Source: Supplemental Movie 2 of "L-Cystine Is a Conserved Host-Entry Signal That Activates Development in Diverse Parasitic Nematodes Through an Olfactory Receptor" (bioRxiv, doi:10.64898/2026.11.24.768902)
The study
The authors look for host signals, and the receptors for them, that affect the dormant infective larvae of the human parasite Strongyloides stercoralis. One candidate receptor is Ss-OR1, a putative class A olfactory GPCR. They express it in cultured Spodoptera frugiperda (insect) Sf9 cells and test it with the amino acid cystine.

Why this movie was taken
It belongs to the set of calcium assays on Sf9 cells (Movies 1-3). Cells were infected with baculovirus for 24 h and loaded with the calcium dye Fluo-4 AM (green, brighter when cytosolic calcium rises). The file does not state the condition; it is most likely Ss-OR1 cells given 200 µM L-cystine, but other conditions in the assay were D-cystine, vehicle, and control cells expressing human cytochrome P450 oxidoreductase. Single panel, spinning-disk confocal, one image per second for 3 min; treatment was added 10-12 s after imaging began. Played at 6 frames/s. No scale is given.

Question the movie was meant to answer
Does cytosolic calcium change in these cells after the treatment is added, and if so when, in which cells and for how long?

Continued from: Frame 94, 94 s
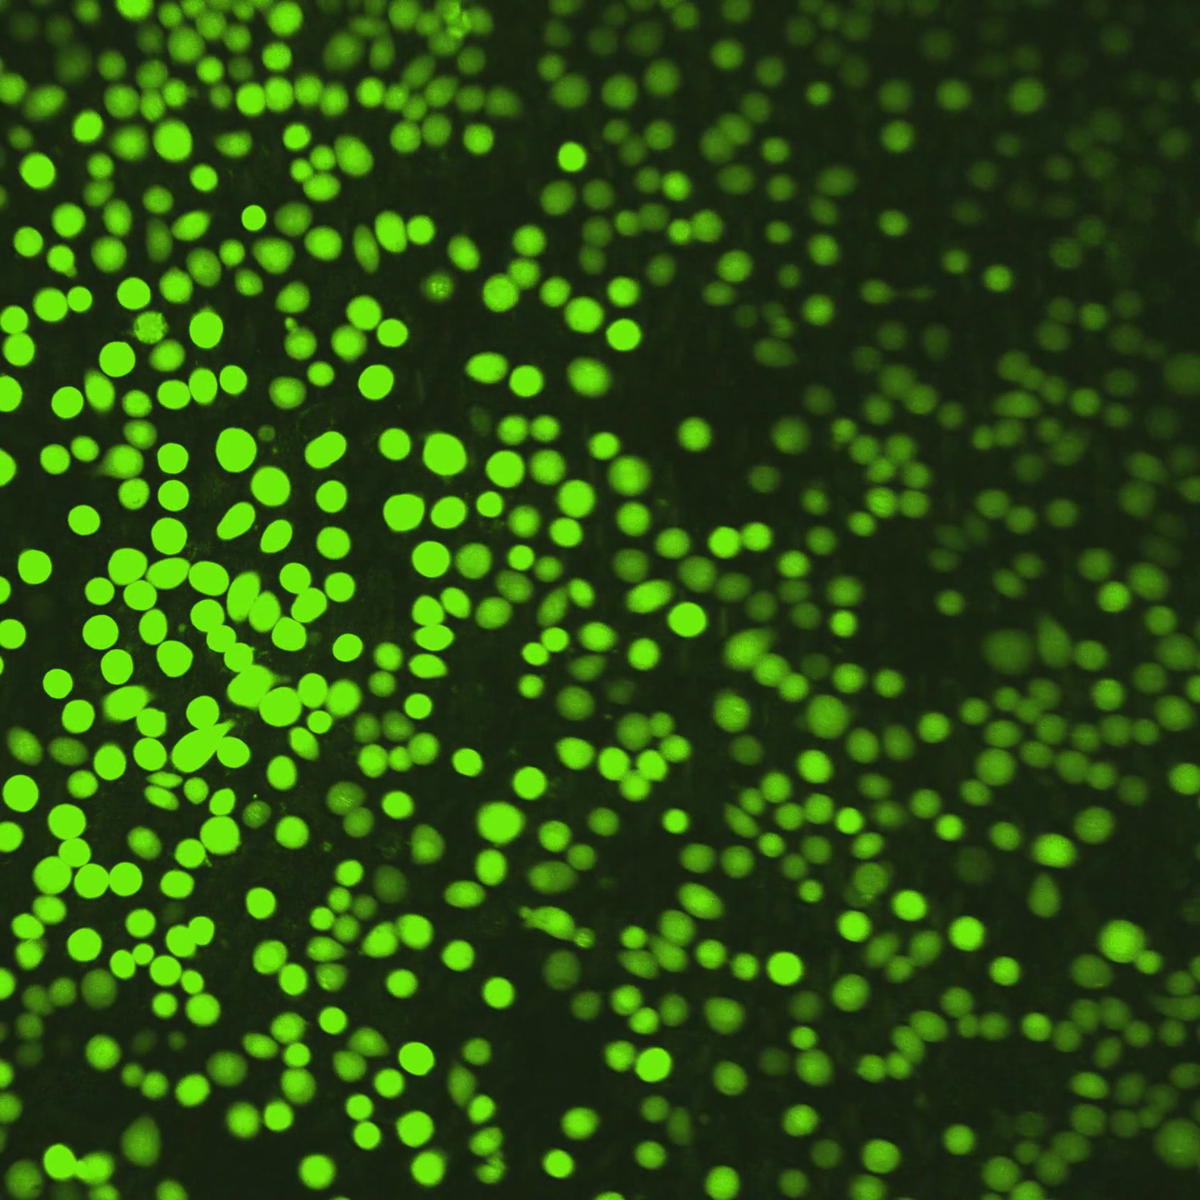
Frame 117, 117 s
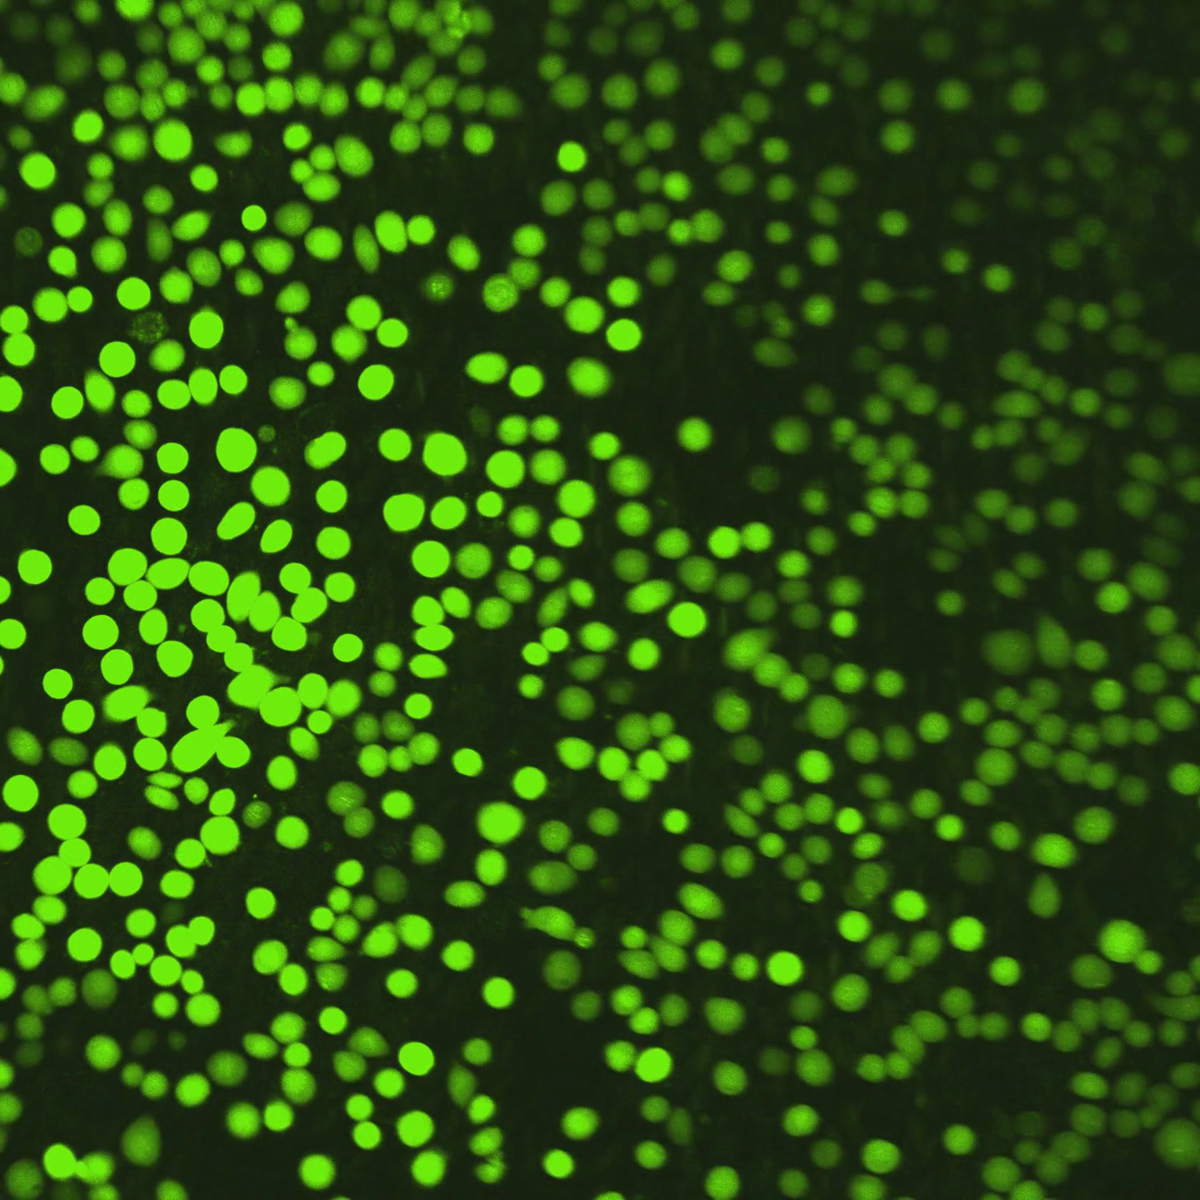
Most cells still hold calcium high, about 105 s after addition. Even the last pocket to fire has stayed bright for some 50 s and the upper-field cells for about 75 s, with no new recruitment or oscillation. Unsaturated cells rise only another 2-4%, so the slow climb is levelling off. Continued entry balancing the pumps still fits, but weakened pumps or leaky membranes could also sustain it.

A few cells leave the plateau alone. On the late-responding side, one cell falls from saturation between about 92 and 105 s, to a level below its own resting signal. The already speckling cell nearby fades in step, and another, farther inward, dims slowly and becomes grainy. These falls are no faster than the earlier smooth drop-outs, so speed alone does not separate membrane failure from calcium clearance. The end level is more telling: a cell that finishes dimmer than at rest has probably lost cytosolic Fluo-4, whereas one that returns to its resting level could simply have cleared calcium. Infected cells under calcium overload could fail in the first way. A dye that reports membrane integrity would separate the two.

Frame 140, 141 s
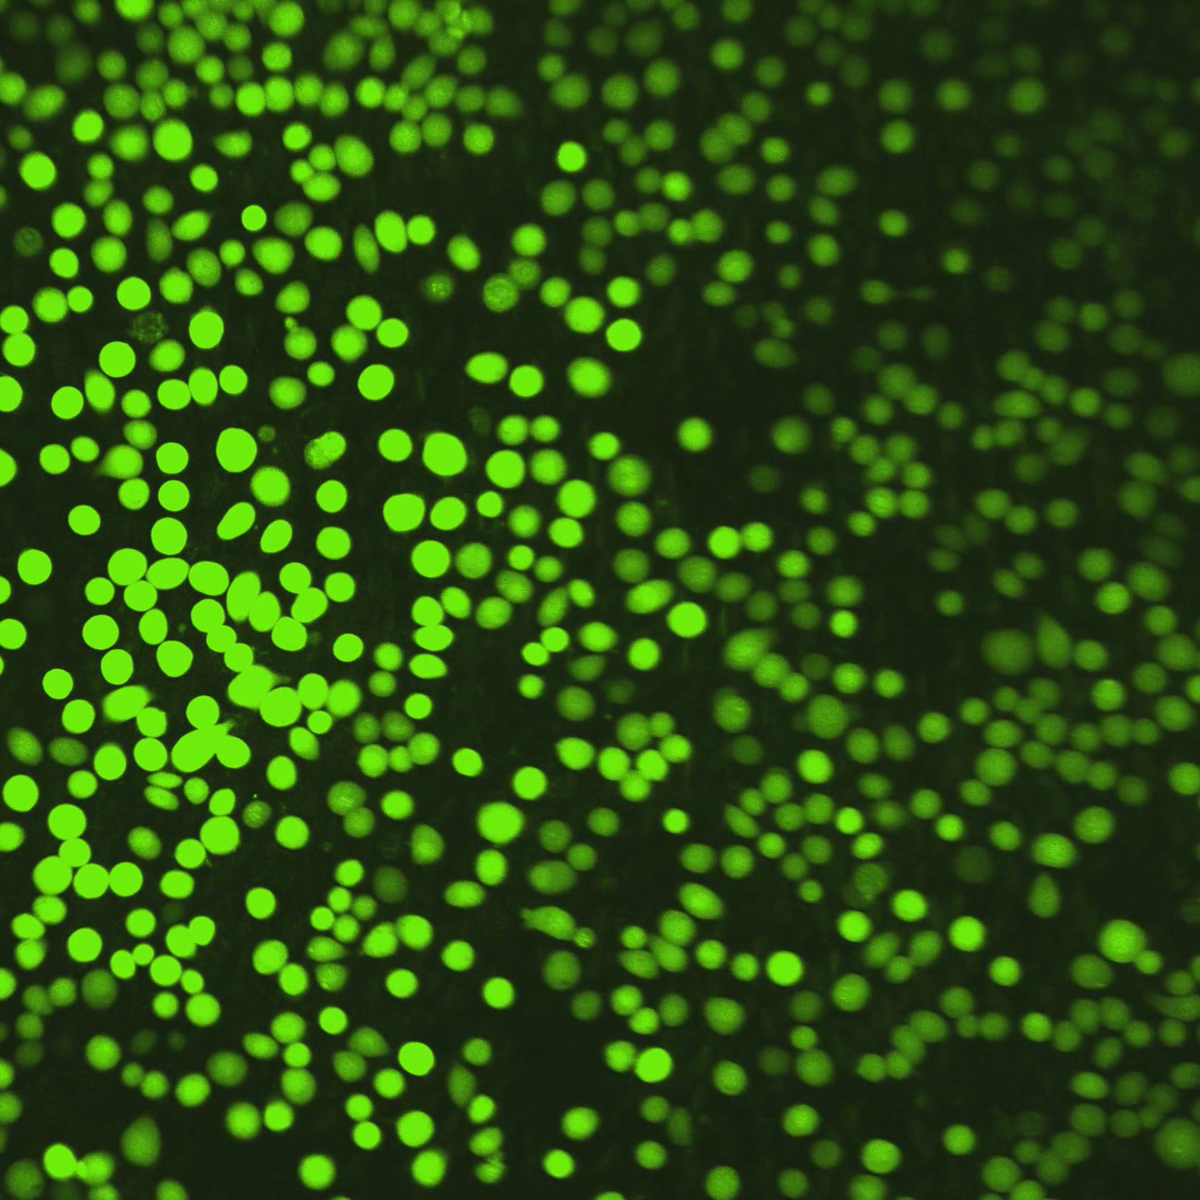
The culture still holds its calcium plateau about 130 s after addition, with no new recruitment, second wave or oscillation. Upper-field cells have now stayed high for about 100 s and the last pocket to fire for about 75 s. Many cells on the early-responding side are not saturated, and most of them also stay nearly level, so the plateau there is not just a ceiling effect. That fits continued entry balancing the pumps, although it does not rule out impaired clearance or lasting leak.

Drop-outs continue one cell at a time. A touching pair on the late-responding side, of which one cell was already bright at rest, loses its even Fluo-4 signal and becomes granular while neighbours stay bright; the cell that was dimmer at rest goes first. Lost cytosolic dye or falling calcium could both unmask dye in organelles this way. On the early-responding side, two separate cells fall over 10-15 s, from about 119 and 130 s, and return to their own resting level without obvious speckling. That could be real calcium clearance. There is still no coordinated recovery.

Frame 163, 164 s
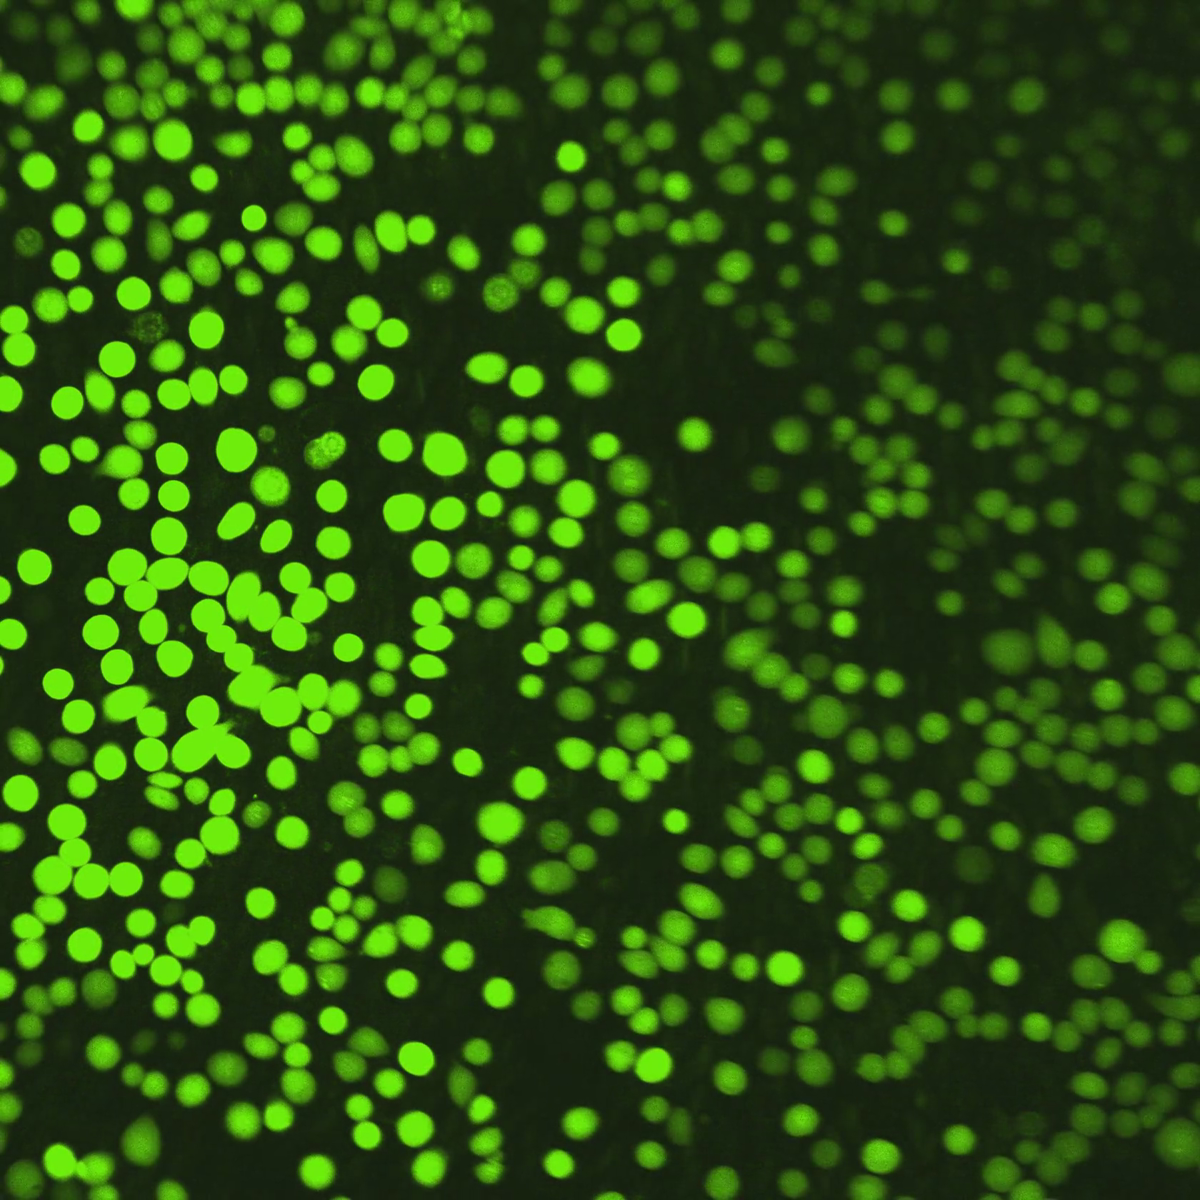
The culture still holds cytosolic calcium high about 150 s after addition, with no new recruitment, oscillation or coordinated recovery. The last pocket to fire has now stayed bright for roughly 100 s and the upper-field cells for about 125 s. Unsaturated cells on the early-responding side also stay nearly level, so neither strong bleaching nor general calcium clearance is evident. Steady entry matched by pumps remains the simplest explanation, but persistent membrane leak would also hold this level.

Two single cells leave the plateau. On the early-responding side, one that had held steady since its first rise starts to fall at about 158 s and has lost roughly half its signal by 164 s, still smooth. On the late-responding side, another cell close to the touching pair that turned granular loses part of its even Fluo-4 signal and shows bright internal grains, while the pair becomes more coarsely textured. The granular cells keep their outlines and much of their signal, so this could be partial dye loss or falling calcium unmasking dye in organelles, rather than outright rupture. Their neighbours stay bright, so failure or recovery belongs to individual cells, perhaps reflecting how far infection has progressed in each.

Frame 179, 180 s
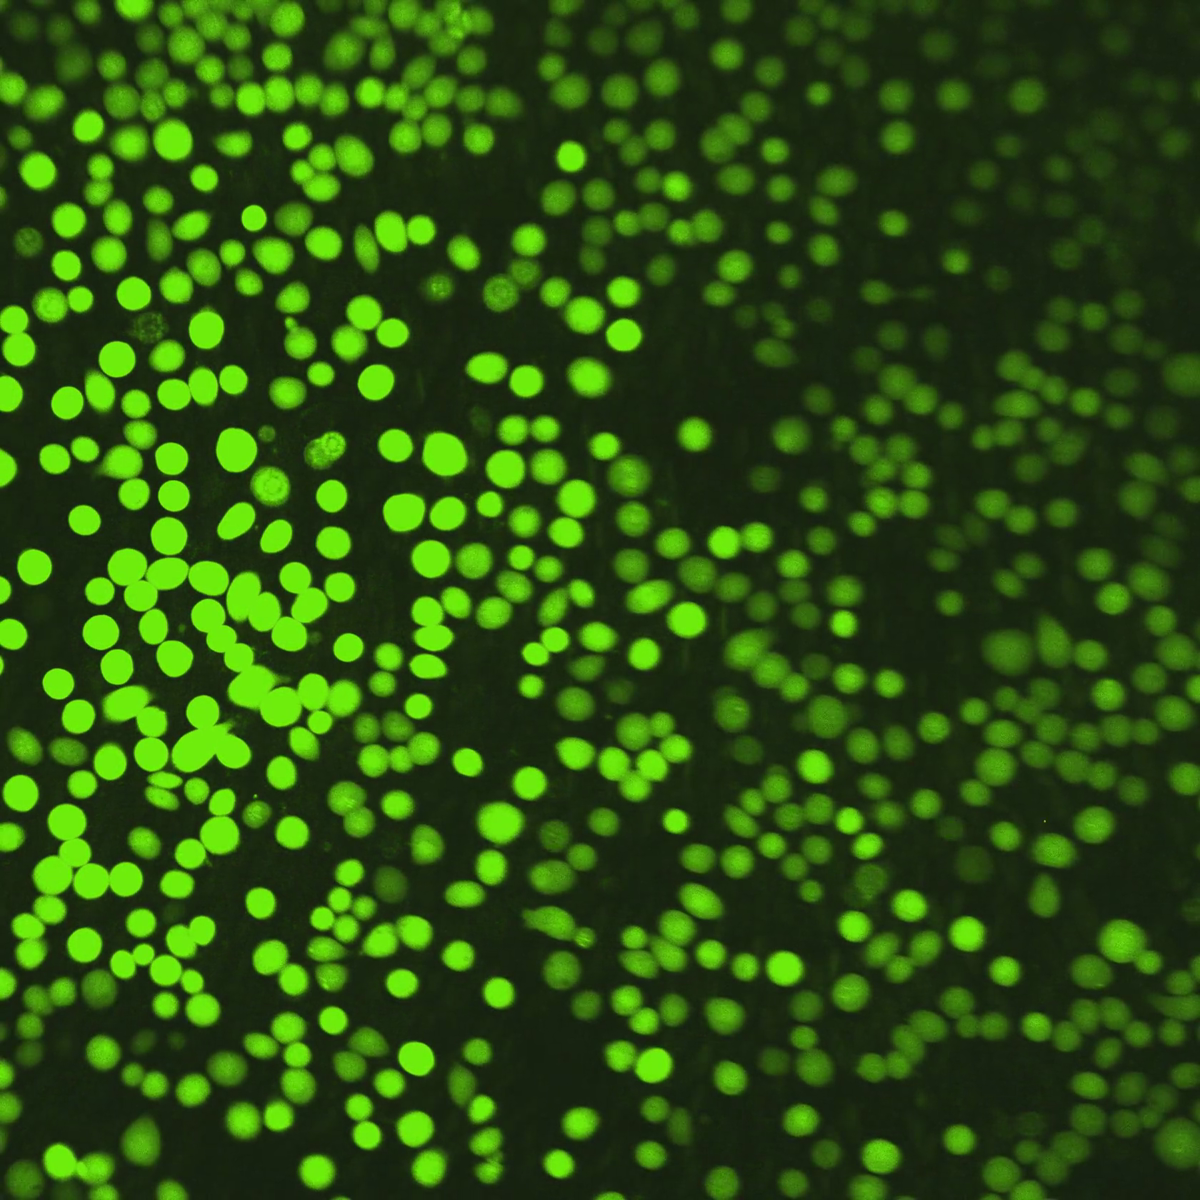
The culture ends the recording with cytosolic calcium still high, nearly 170 s after addition, and there is no coordinated recovery, new recruitment or oscillation. Unsaturated cells across the early-responding side and centre are essentially level over these 16 s. Many GPCR calcium signals decline within a minute or two as receptors desensitise and stores empty, so this persistence implies lasting entry, weak clearance or leak. It also gives little support to the general desensitisation I suggested at 47 s.

Single cells still leave the plateau. The early-responding cell that began to fall at about 158 s reaches its resting level by about 175 s, smooth throughout, so a cell here can lose its whole signal within 20 s while its neighbours hold theirs. On the late-responding side, the cell that had begun to turn granular now shows clearer internal grains.

Calcium therefore does change: the rise begins about 10 s after addition, starts in the last cells by about 50 s, and outlasts the movie. Whether L-cystine acting on Ss-OR1 causes it requires knowing the condition here and comparing D-cystine, vehicle and control-protein recordings.

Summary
Resting Sf9 cells keep cytosolic calcium low with pumps; a stimulus can raise it by opening internal stores or plasma-membrane channels, which Fluo-4 reports within seconds. Here cells hold baseline until 21 s, when calcium rises on one side of the culture, roughly 10 s after addition; about a quarter have started by 23 s. Recruitment then crosses the upper field by 34-45 s, the opposite side by 49-57 s, and a central-lower pocket, whose last cells start by about 60 s.

Individual cells make a first step within about 1-7 s, then most creep higher until roughly 100-120 s and stay level to 180 s without visible oscillations. The front crosses cell-free gaps, yet for about 30 s stalls between cells only a few diameters apart. Delayed arrival of a dissolved stimulus, carried by flow, explains this better than a relay between cells. Sustained entry, weak clearance or membrane leak could explain the plateau. About one in eight early responders sags by 47 s. Some individual cells drop out completely over 10-25 s: smooth ones return to resting level, while others turn granular or end below it, perhaps through dye loss. Neither the receptor nor its signalling pathway is visible, so a Gq-IP3 route remains hypothetical.

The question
Yes: cytosolic calcium rises after addition in about 95% of the cells that can be scored. The first clear rise is at 21 s; 47, 57 and 71 s show recruitment across the culture; 94, 141 and 180 s show the plateau. Late cells stay high for over 110 s and upper-field cells for about 140 s, beyond the recording's end. A few cells stay dim, and those saturated at rest cannot be scored.

The movie answers whether, when and where clearly, but duration only partly, because the response outlasts it and saturation hides true peaks in many late cells. It cannot identify the cause, because its condition is unstated. Two companion recordings (Movies 1 and 3, conditions also unstated) show no wave, so imaging and handling alone are unlikely to produce it. D-cystine, vehicle and control-protein recordings must be matched to it by name.

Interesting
1. Ragged bodies and specks between cells lose their signal in place as the wave passes, a median of about 6 s after nearby cells fire. They persist in Movies 1 and 3, so this is not bleaching. The arriving solution may dissolve, quench or wash away dye in dead material, so it may also affect membranes without any receptor. Confidence is high for the loss, low for cause. Add an inert tracer dye with vehicle, use gentle perfusion, and test the solution on uninfected and dead, dye-loaded cells.

2. Most cells plateau rather than recover. In Movie 4, which looks like the same assay but has no stated condition, a similar wave falls back near baseline about a minute after its peak, so Sf9 cells in such a preparation can lose the signal. Here calcium entry could persist, or infection or leak could impair clearance. Confidence is high for lasting signal, low for mechanism. Remove external calcium before or during the plateau, block store-operated entry or phospholipase C, wash out the ligand, and use a lower-affinity dye.

3. Drop-outs come in two kinds. Several cells on the early-responding side and near the middle, dim at rest, fall smoothly to resting level; cells on the late-responding side, two of them intensely bright at 0 s, mostly turn granular. The first may be clearing calcium and the second losing cytosolic dye. Confidence is low because few cells do either. Track every cell with propidium iodide, a calcium-insensitive cytosolic dye and an infection marker, alongside uninfected cells.

